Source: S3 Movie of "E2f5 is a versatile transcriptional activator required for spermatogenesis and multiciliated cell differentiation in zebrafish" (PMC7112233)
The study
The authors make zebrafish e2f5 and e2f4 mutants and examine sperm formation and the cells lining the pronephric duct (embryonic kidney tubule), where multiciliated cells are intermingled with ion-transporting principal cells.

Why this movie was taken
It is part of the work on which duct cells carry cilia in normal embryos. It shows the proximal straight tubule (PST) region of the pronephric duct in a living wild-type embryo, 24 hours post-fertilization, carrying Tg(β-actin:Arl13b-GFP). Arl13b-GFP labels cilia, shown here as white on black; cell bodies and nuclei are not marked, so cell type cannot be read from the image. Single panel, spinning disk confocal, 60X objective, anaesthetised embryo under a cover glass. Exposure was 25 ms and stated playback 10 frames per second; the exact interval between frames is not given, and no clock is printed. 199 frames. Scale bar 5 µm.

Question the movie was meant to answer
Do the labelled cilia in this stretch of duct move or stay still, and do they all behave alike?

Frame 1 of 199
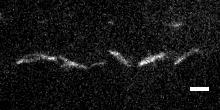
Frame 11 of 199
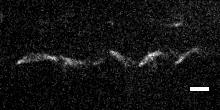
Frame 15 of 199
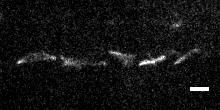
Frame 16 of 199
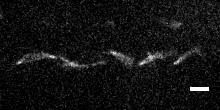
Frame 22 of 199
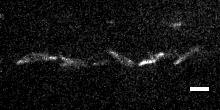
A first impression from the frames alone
A nearly still, full-length cilium sits immediately beside vigorously beating ones. Seen: the rightmost cilium keeps one line throughout, its outer part shifting only about 0.1 µm, while neighbours a few micrometres away bend repeatedly about fixed bases. It is comparable in length to the beaters, so shortness alone does not explain its stillness. Inference: it could be a motile-type cilium not yet activated, one lacking dynein arms, one held against the wall, or one beating along the line of sight. If many duct cells show this at 24 h, motility may switch on cilium by cilium or differ by cell type. Cell type cannot be read here.

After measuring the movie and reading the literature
One kidney-duct cilium swings less than its neighbours
In one recording of a one-day-old zebrafish kidney duct, one cilium swings roughly two to four times less than its two neighbours in the imaged plane, but it is not still and may be beating fast with a small swing or in depth.

What cannot be tested comes first. This is one cilium in one embryo, in one focal plane, with no cell marker and no stated frame interval. The other two movies are unlabelled 5 dpf recordings. The cause of its low motion is therefore untested.

The authors cite this movie alone for all cilia in the proximal straight tubule being motile at 24 hpf. The first reader saw a nearly still cilium at the right end of the row. The contrast with its two neighbours is real. Its outer quarter shifts sideways by 0.10 µm after noise correction, against 0.43 and 0.32 µm, and this holds through the recording. Drift and repeated frames do not explain it.

It is not still. Its motion exceeds all 20 static simulations, its outer two quarters move together (r=0.50; simulated maximum 0.17), and motion grows towards the tip. A streak above the row measured identically shows none. No reliable rhythm was found.

A control then went against my first reading. The arch at the left has the same small frame-to-frame motion, yet its averaged image is about 2 µm wide, as expected of beating blurred within each exposure. Synthetic cilia confirm that fast beating reads low on this measure. Averaged width is the safer test. The rightmost cilium stays narrow, 1.05 µm against 1.91 and 2.17, so its in-plane tip amplitude is at most about 0.45 µm, some two to four times less than its neighbours. But a 34-46 Hz beat of 0.4 µm reproduces it well, so it may be motile with a small swing. The dim segment is equally narrow: 2 of 7 traced segments are low on both measures, so the cilium is not unique.

Depth motion remains open. Flicker is no more than noise, but brightness falls by more than half along the shaft and a faint tail continues beyond the visible tip. 'Full-length' is therefore unproven.

I favour a low true swing (about 55%), then beating in depth or out of focus (30%), then a non-motile cilium rocked by flow (12%). Immaturity, missing dynein and wall contact cannot be told apart.

The figures and supplements bearing on duct cilia show no 24 hpf motion. Mixed motility among neighbours is known in the left-right organizer (PMC5608511) and delayed onset in daw1 mutant duct (PMC9270974). What is left is one unequal amplitude in wild-type duct: a small caution, not a refutation.

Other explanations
1. Normal-amplitude beating mainly along the line of sight, or only the stiffer basal part in focus: about 30%. For: intensity loss, faint tail, one plane; the review describes corkscrew beating. Against: outer-half flicker equals noise (0.157, 0.138 against 0.154, 0.141), though depth beating fully averaged in each exposure would not flicker.
2. Truly non-motile cilium shaken passively: about 12%. For: no reliable rhythm. Against: a fast small beat fits as well; authors report no motility-gene expression in, and no cilia on, principal cells. No cell marker here.
3. Large in-plane beat blurred by the exposure: under 3% for this cilium, since 0.8 µm amplitude would give 1.78 µm width. It does fit the arch.
4. Held against wall or bundled: sub-case of the best reading, untestable.
5. Drift, noise or repeated-frame artefact: under 3%.

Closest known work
Nearest, opened: PMC5608511, left-right organizer cilia with dynein arms are either motile or immotile, set by Notch/Her12. Same: mixed behaviour among neighbours; differs: organ, stage, counted and genetically tested.
PMC9270974 (opened): Daw1 times motility onset; daw1 mutant duct cilia beat more slowly and are disorganized at 25 hpf, near normal by 34 hpf. Same organ and age; wild type is the control there.
PMC9844391 (opened): review; coordinated duct beating by 50 hpf, multiciliated cells added after 24 hpf, unciliated principal cells disputed.
PMC1781496 (opened): single 9+2 cilia beside tufts at 36 hpf, presumed motile.
PMC5383854 (opened): Arl13b overexpression reduces beat amplitude in the left-right organizer; a reporter caution, though neighbours carry it too.
PMC3771994, PMC6989091 (opened): no match in passages read. PMC3555896: abstract only.
Left as new: only unequal in-plane amplitude between adjacent cilia in one wild-type 24 hpf duct, not found in these searches. Kramer-Zucker 2005 was not opened.

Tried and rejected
Rejected: complete stillness; drift and repeated frames; jitter shared with other structures; large in-plane beating hidden by blur, for this cilium; intermittent bouts. Withdrawn: the flat 'four times less' claim, since per-frame SD under-reads fast beating (arch and synthetic control). Not claimed: a 0.256 cycles/frame tip peak (8.3 times mean) that fell to 3.7 in the straightened analysis. Against uniqueness: the dim segment is equally narrow (0.99 µm) with low motion (0.15 µm corrected; about 0.11 raw after its first 40 frames).

